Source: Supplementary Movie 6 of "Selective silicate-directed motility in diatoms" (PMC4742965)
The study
The authors film benthic diatoms, single-celled algae with silica cell walls that glide on surfaces, and test whether dissolved silicic acid (dSi) affects how they move. Most of the work uses Seminavis robusta. Aluminium oxide particles (63-200 µm across) loaded with sodium silicate serve as small local sources of dSi; unloaded particles are the controls.

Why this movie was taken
It repeats the bead test with a second benthic diatom, Navicula sp., isolated from a mudflat at Solana Beach, California. The cells were starved of dSi before a dSi-loaded bead was added. Single panel, inverted light microscope, greyscale; no fluorescent marker is described. In the paper's assays the bead is the centre of the observed area. The printed clock (min:s) runs from 00:00 to 20:00, over 241 frames, so about 5 s per frame; playback is 50 times real speed. Scale bar 100 µm. No Navicula control movie is listed.

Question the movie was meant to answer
How do dSi-starved Navicula cells move and distribute over 20 min in the presence of a dSi-loaded bead?

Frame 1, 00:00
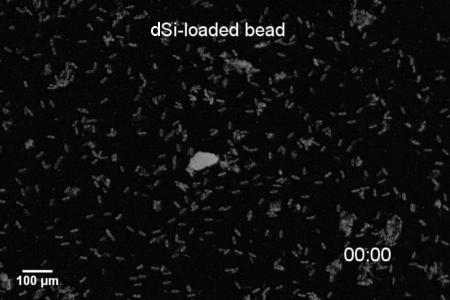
Each Navicula cell is a single pennate alga, here a rod about 20-30 µm long, locked inside two overlapping silica valves. Diatoms build new valves at each division from silicic acid taken up through silicon transporters, so cells starved of dSi generally stall in the cell cycle until silicon returns. Raphid diatoms such as Navicula cannot swim. They secrete adhesive mucilage through the raphe, a slit in the valve, and an actin-myosin system beneath it is thought to pull on these strands, driving the cell along its long axis with frequent reversals.

The experiment asks whether hungry cells use this gliding to find silicon. The bead, roughly 100 µm long, should leak dSi and set up a gradient that is steepest close by; small molecules diffuse about 100 µm in several seconds, but take many minutes to spread across this field.

At time zero the population is still dispersed: single cells lie at mixed orientations throughout the field, and clumps, probably held together by mucilage, sit far from the bead as well as near it. A few cells already touch the bead or cluster beside it, but no crowd surrounds it. This is the baseline for any later accumulation; one frame cannot show which cells are gliding.

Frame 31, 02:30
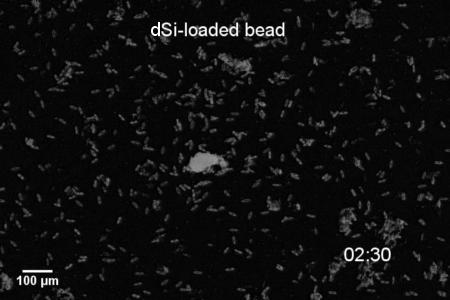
The Navicula cells are gliding, and more of them already move toward the bead than away from it, although no crowd has formed there yet. The largest clumps hold their places while single cells cover about 5 µm/s, so this is active movement over the surface rather than drift of the whole field. Between roughly 100 and 400 µm from the bead, about five glides in eight over this interval carry a cell closer to it.

The small knot beside one end at time zero is drawn by 02:30 into a compact fringe joined to the bead's flank. Cells cover no more of the first 50 µm around the bead than they did at the start, so this fringe is a rearrangement of cells already there, not a gain.

By now dSi could have diffused several hundred micrometres, though the concentration should still fall steeply away from the bead. An excess of inward glides so far out fits cells sensing that gradient and is hard to get from chance encounters followed by sticking in mucilage. Without a Navicula control, though, dSi itself cannot be named as the cause. Farther out, cells remain dispersed at mixed orientations.

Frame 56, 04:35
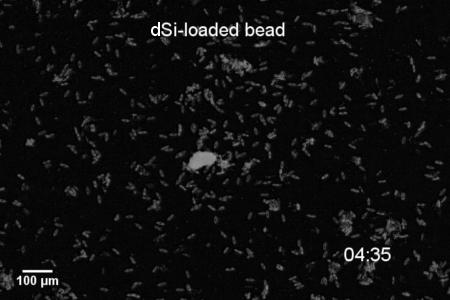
The Navicula cells are beginning to thicken around the bead, although contact with the bead itself is still temporary. The fringe joined to its flank at 02:30 shifts and loosens. Around 03:10-03:30 cells string out beneath the bead, and by 04:35 its outline is cleaner, with the small cluster at one end again loose. The compact fringe was therefore a passing arrangement.

The wider neighbourhood is changing more steadily. Cells now cover about a fifth more of the ground within 200 µm of the bead than at time zero, most clearly at its clustered end and on the side toward the nearest large clump, which was already the more crowded side. The early build-up is thus a loose halo, not a coat.

Turnover at the bead weakens the idea that cells simply hit it and stick for good. Raphe mucilage has to grip and release for a diatom to glide, and reversals carry cells off again. A dSi gradient that biases runs or reversals would gather cells loosely in this way, but the inward excess among glides is small over this interval, so random gliding remains possible. The large clumps mostly stay in place, and the outer field remains populated.

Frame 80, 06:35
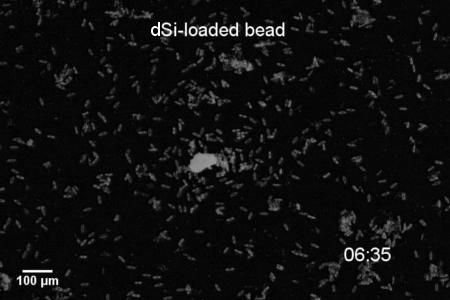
The Navicula cells are now accumulating at the bead, with the densest group at one end and smaller gains on its other sides. The small cluster left there at 04:35 does not disperse. By 05:15 its cells string outward from the bead, then they loosen into a broader patch, and by 06:35 more cells pack against that end, with others close above, below and at the opposite end. Cells now cover about a third more of the first 50 µm around the bead than at 04:35, and most of this gain comes after about 06:00.

Silicic acid could by now have diffused across much of this field, but its gradient would still be steepest near the bead. Nearly two in three glides between 100 and 400 µm carry cells inward over this interval, which fits gliding biased up that gradient, for example by fewer reversals on the way in. Mucilage snagging at the existing cluster could explain why one end leads, though not why the other sides gain too.

The distant clumps persist and the outer field is not visibly emptied, so how far the recruits have come is not yet clear.

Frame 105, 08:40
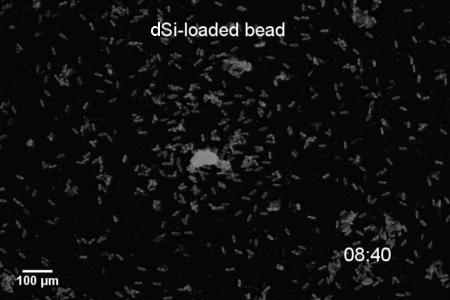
The Navicula cells continue to hold a loose, mobile gathering around the bead, and it now reaches well beyond one end. The tuft there is compact at 07:15, splays along the flank by 07:40, and fans outward by 08:20. By 08:40 it has split into a tight knot on the bead and separate small groups within about 100 µm, while other cells gather against the opposite shoulder. Cover close against the bead hardly changes, but the zone 50-100 µm out gains nearly a fifth, so the crowd is growing outward. Its arrangement changes within tens of seconds, which favours repeated short runs and reversals nearby over permanent sticking.

The bead itself tilts back and forth and has a different outline by 08:40. Attached cells are probably pulling on it through raphe mucilage, since gliding diatoms are known to drag particles, though gentle fluid motion could contribute.

About two in three glides between 100 and 400 µm still carry cells toward the bead, which fits a dSi response better than crowding by mucilage alone. The ground 200-500 µm out, especially below the bead and off its clustered end, is beginning to look sparser, so some recruits have probably come from there. The large clumps stay put.

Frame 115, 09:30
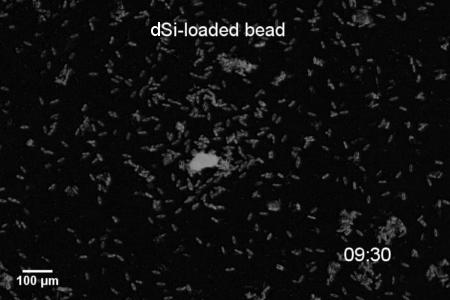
The Navicula cells are still exchanging places around the bead, while their gathering thickens into a diffuse halo rather than a single tuft. The tight knot on the bead at 08:40 opens by 08:50 into a loose arc of separate cells. It regroups and loosens again through 09:20, and by 09:30 a ragged tuft with a strand of cells reaches outward from that end. More cells sit on the bead's upper edge, and several below it lie nearly parallel, slanting past the bead rather than all pointing at it. Despite the shuffling, cover within 50 µm rises by about an eighth in under a minute.

Cells aimed past the bead argue against each cell turning its long axis toward it. A bias in when cells reverse would bring them closer without orienting them, and moving cells glide about as fast here as far from the bead, so slower gliding need not be invoked. Shared mucilage trails might explain the parallel rows.

The zone within roughly 200 µm, especially above the bead, now looks more crowded than much of the outer field. Part of that unevenness was there from the start, and the distant clumps persist.

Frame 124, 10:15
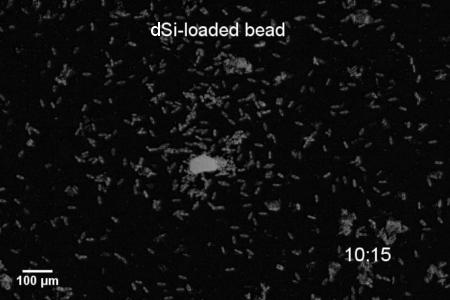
The Navicula cells are now keeping a denser gathering against the bead, and it is spreading around it. The tuft at one end draws in its outward strand and stays as a packed knot throughout, though its members keep shifting. Beneath the bead, the slanting parallel cells give way by 09:50 to a small cluster that persists. Above, cells bunch near one shoulder from about 09:50, while others form loose rows running past the opposite shoulder by 10:15. Cells now cover nearly twice as much of the first 50 µm around the bead as at time zero.

Growth on several sides is harder to explain by snagging on one sticky cluster, and fits cells turning back when they move away from high dSi. The rows still run past the bead, so biased reversals remain more likely than steering of the cell axis.

The distant clumps stay anchored, but the nearest one stretches and contracts over tens of seconds. Its cells are therefore probably motile and held by mucilage, rather than inactive. The ground 200-500 µm below the bead now holds about a third fewer cells than at the start, and the other outer ground beyond the bead's ends has thinned too, so the halo is probably being fed from a few hundred micrometres away.

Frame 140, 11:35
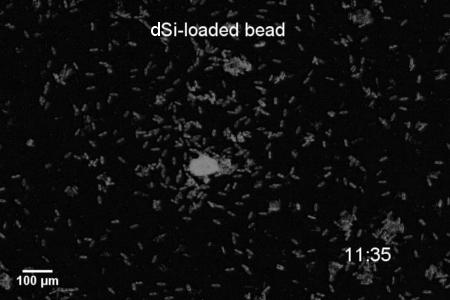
The Navicula cells now surround the bead more evenly, but the gathering still works by turnover rather than steady packing. The rows running past its shoulder at 10:15 break up by about 10:40, and by 10:55 single cells crowd nearly every side. The halo then fluctuates, and by 11:35 it is somewhat more open above the bead, while the knot at one end and a loose group beneath remain. This short-lived order suggests that the rows were passing traffic, with little sign of lasting mucilage trails.

Starved diatoms are known to take up silicic acid rapidly when it returns, so cells near the bead are probably feeding while they move. Their uptake could also steepen the local gradient, though nothing here measures it.

A loose band about 200 µm above the bead persists, with cells at mixed orientations, so the inner crowd is not simply drawing everything inward. Distant clumps change shape but stay put, and net gain over this interval is small.

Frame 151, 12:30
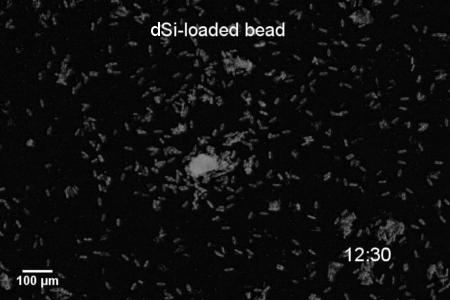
The Navicula cells are keeping their crowd around the bead while passing between small, short-lived groups within it. The knot at the bead's end stays packed to about 12:00. By 12:20 a strand of cells joins it to a group above that shoulder, but by 12:30 the link has broken, leaving loosely splayed cells on the bead and separate groups roughly 100-150 µm away. Beneath the bead, the loose group draws out into a ragged string.

Moving cells here glide at about 5 µm/s, so they could cover such distances within half a minute. They are about as fast close to the bead as far from it, so the crowd is not held by slower gliding. In the diatom Seminavis, cells near a dSi bead even speed up about twofold (PMC6331598). Reversals that turn cells back toward the source would keep the exchange local, with mucilage contacts briefly holding the strands together. Cell-to-cell adhesion alone could make the groups, but explains less readily why they keep re-forming around the bead.

The bead tilts again by 12:30, consistent with cells tugging on it. The band above it and the distant clumps persist, and the number of cells near the bead has levelled off.

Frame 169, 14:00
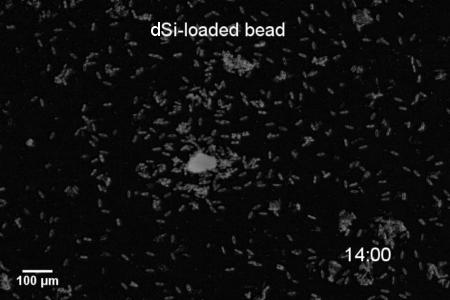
The Navicula cells are now filling in the space around the bead, turning scattered groups into a broader, more continuous halo. At 12:30 a fairly open gap separated the bead from the band about 200 µm above it. Cells spread into that gap from about 13:15, and by 13:45 a curved file runs from the band almost to the bead. By 14:00 the file has broken up, but cells remain dispersed through the gap, while others pack beneath the bead and along the flank opposite the old knot.

This weakens my earlier reading of the band as separate from the inner crowd: the two probably exchange cells. More glides still carry cells toward the bead than away from it, but cover within 200 µm is no higher than at 10:15, so the halo is mostly being redistributed and has nearly stopped growing. If the bead is still releasing dSi, a small source should sustain a gradient falling roughly with distance, so biased reversals could act across a wide zone. Mucilage trails may have guided the brief file. The largest distant clumps and many outer cells remain.

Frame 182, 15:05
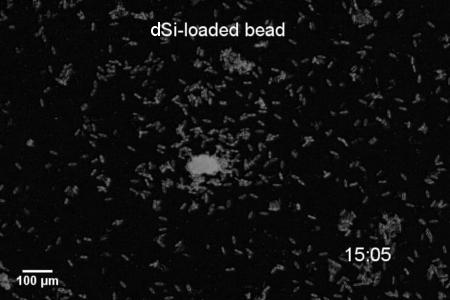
The Navicula cells are tightening their gathering against the bead, while the continuous halo of 14:00 proves partly temporary. Along the flank of the old knot, cells draw into a compact, rounded knot between 14:10 and 14:20. It holds to about 14:30, splays by 14:45 as cells string outward from that shoulder, and by 15:05 is a dense, ragged tuft. The group beneath the bead also loosens, then lies closer to its lower edge.

Knotting within about 10 s is too fast for recruitment from afar. Neighbours probably glided together over tens of micrometres, or pulled on one another through mucilage, and then released. A few cells have sat at this end since time zero, so they may act as a lasting anchor for each new tuft.

The bead's own outline also broadens and becomes more ragged from about 14:20, probably because cells are climbing onto it or packing against its edge, though a roll of the bead could contribute. The crowd reforms after each loosening, as biased reversals near dSi would produce, and a cell-coated bead could now help to hold it.

The band above remains, and the space below it partly reopens, so the earlier filling was not steady inward movement. Distant clumps and scattered outer cells also persist.

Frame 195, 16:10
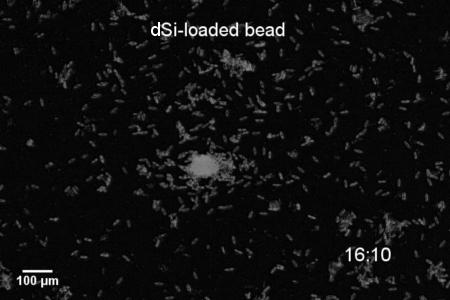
The Navicula cells are holding a dense collar close around the bead, and its densest part still renews itself on one flank. The tuft of 15:05 curls into an arc by 15:15, scatters into looser cells by 15:25, then spreads beneath the bead by 15:40. Cells ring most of the bead by 15:50, and by 16:10 they again pack that flank and the lower edge. The collar outlasts each arrangement, so retention seems to act on cells that keep gliding, as expected if they turn back more often when they leave high dSi.

Favouring one flank suggests a second influence. The few cells fixed there since time zero may snag others, and mucilage left by earlier cells or uneven dSi release could add to it. Just above the bead, the crowd thins as the collar fills, but I cannot say whether those cells moved inward or away. A small group about 100 µm above one shoulder stays put while changing shape, so cells can also cluster off the bead, probably through shared mucilage. The band and distant clumps remain, and the total near the bead is steady, so this is redistribution rather than fresh recruitment.

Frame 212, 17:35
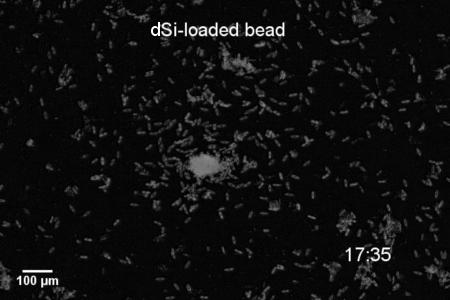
The Navicula cells are shifting their crowd from the bead's favoured flank into a wider zone around it, refilling the thinned space just above. Cells string off one shoulder by 16:25, and short, nearly parallel files form above the opposite shoulder by 16:40. The files loosen, then skirt the bead's upper edge by 17:05. One longer file briefly reaches that shoulder at 17:20, and by 17:35 several rows lie above it. The flank tuft thins and re-forms, while cells below curl into short strands and then a loose cluster.

Most rows pass the bead obliquely, so reversals biased by dSi still explain the retention better than cells turning to face the source. Side-by-side alignment of crowded rods, or shared mucilage, could produce the files. The small group above one shoulder, which I described as staying put, disperses by about 16:40, so that clustering was temporary too.

Distant clumps and scattered outer cells persist; this looks mainly like local redistribution, with no clear new recruitment from afar.

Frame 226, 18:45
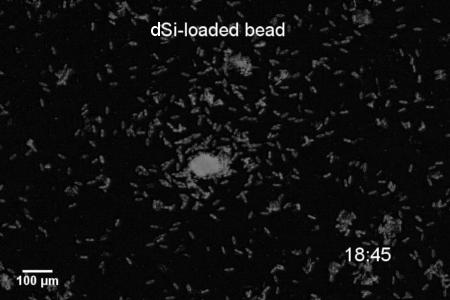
The Navicula cells keep their crowd around the bead by continual exchange, and it ends this interval drawn closer to the lower edge and one flank. A curved file reaches the shoulder above that flank at 17:45 but breaks up by 18:00, while the cells beneath string out, then separate by 18:10. Cells fringe most of the bead at 18:20, and by 18:45 they pack along its lower edge and form a tuft on the flank. Others lie almost parallel along the opposite shoulder, again passing the source rather than pointing at it. This still fits biased reversals near high dSi, with mucilage shaping the brief files. The bead's outline stays broad and ragged even as the files come and go, so some cells probably now remain on it.

The nearest large clump sends out a short strand by 18:10 and is more compact by 18:45, so it may be exchanging cells with the crowd. A small stack of side-by-side cells about 250 µm from the bead's edge stays put, so not every nearby cell is drawn in. Outer cells also remain scattered, and net recruitment looks small.

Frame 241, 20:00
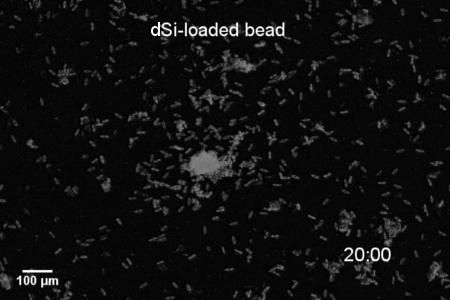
The Navicula cells end the 20 minutes as a mobile crowd around the bead, most of them still trading places. Cells fringe its upper edge and one shoulder at 19:00-19:20, while those beneath draw into a knot, string outward by 19:35 and scatter by 19:50. By 20:00 a new cluster sits below, and a strand of cells about 120 µm long runs out from the favoured flank. Mucilage contacts probably shape these brief strands. The bead's lasting outline is now about 40% larger in area than at the start, so a partial coat of cells has probably built up on it beneath this traffic, although a roll of the bead could contribute.

Compared with time zero, cells cover about twice as much ground within 100 µm of the bead, and the crowd survives repeated loosening. That fits starved cells biasing their glides toward silicon they need for new valves. They do not need to slow down for this, because moving cells stayed about as fast near the bead as far away. Mucilage-linked crowding could contribute to holding them, and no Navicula control separates the two.

The nearest clump stretches again, while the other large clumps, the side-by-side stack and many outer cells remain. The ground 200-500 µm out is sparser than at the start, most clearly below the bead, so the crowd was partly recruited from there.

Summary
Navicula cells glide by secreting mucilage through the raphe, probably hauled by actin-myosin, and they can reverse. Starved cells need silicic acid to build new valves, and the bead should surround itself with a dSi gradient. At 00:00 cells are dispersed, with a small knot beside one end of the bead. A fringe forms there by 02:30 and loosens by 04:35 without any gain close to the bead, but a loose halo within 200 µm is already thickening. Cells then accumulate at the bead itself, mainly from about 06:00 to 10:15, when cover within 50 µm is nearly twice the starting value. After about 11:30 the total within 200 µm stays nearly level, and cells mostly redistribute within the crowd. From about 14:20 the bead's outline also broadens, probably as some cells settle onto it.

Individual clusters knot and splay within tens of seconds, so the crowd is maintained by turnover. About three in five glides between 100 and 400 µm carry cells toward the bead, on all sides of it. Cell axes there show no alignment with the direction of the bead, and moving cells glide at about 5 µm/s both near it and far away. Biased runs or reversals therefore explain the gathering better than steering of the axis or slower gliding. While the crowd grows, the ground 200-500 µm out loses about a seventh of its cell cover, and about a third below the bead.

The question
Largely answered for movement and distribution. The starved Navicula keep gliding, move inward more often than outward from the first minutes, and roughly double their cover within 100 µm of the dSi-loaded bead. Most of that rise is complete by about 12 min. Inward movement extends out to about 400 µm, which a merely sticky bead would not readily cause, so this is recruitment as well as retention. Many cells, including large clumps, stay far away.

The movie alone cannot attribute this to dSi, because there is no Navicula control. In the Seminavis movies of the same study, only a few cells gather at unloaded beads, while loaded ones draw a crowd. Published work on Seminavis describes combined chemotaxis and faster gliding near dSi (PMC6331598). Navicula shows the directional bias here but no clear speeding up. Reversal rates of individual cells remain unmeasured.

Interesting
1. Cells repeatedly gather on one flank (08:40, 11:35, 16:10, 20:00). A few cells are fixed at that end from 00:00 and may snag others, though uneven dSi release or deposited mucilage could contribute. I am confident of the bias and of the early knot, but unsure that it is the cause. Map dSi around beads, stain mucilage, and compare unloaded and rotated beads.

2. The bead tilts (clear by 08:40, again at 12:30), and its lasting outline ends about 40% larger than at the start. Cells may pull on their own silicon source and later partly coat it. I am confident of the movement and the broadening, less so of the causes, since a roll of the bead could change its outline. Compare cell-free beads and beads with cells treated with an actin inhibitor, using focus stacks and tracer particles.

3. Several clumps and a side-by-side stack about 250 µm from the bead's edge hold position for 20 min while neighbours glide. They may be mucilage-bound, immotile, or less responsive to dSi. I am confident they persist; their physiological state is a guess. Combine viability and mucilage stains with single-cell tracking, then disperse the clumps gently and retest.

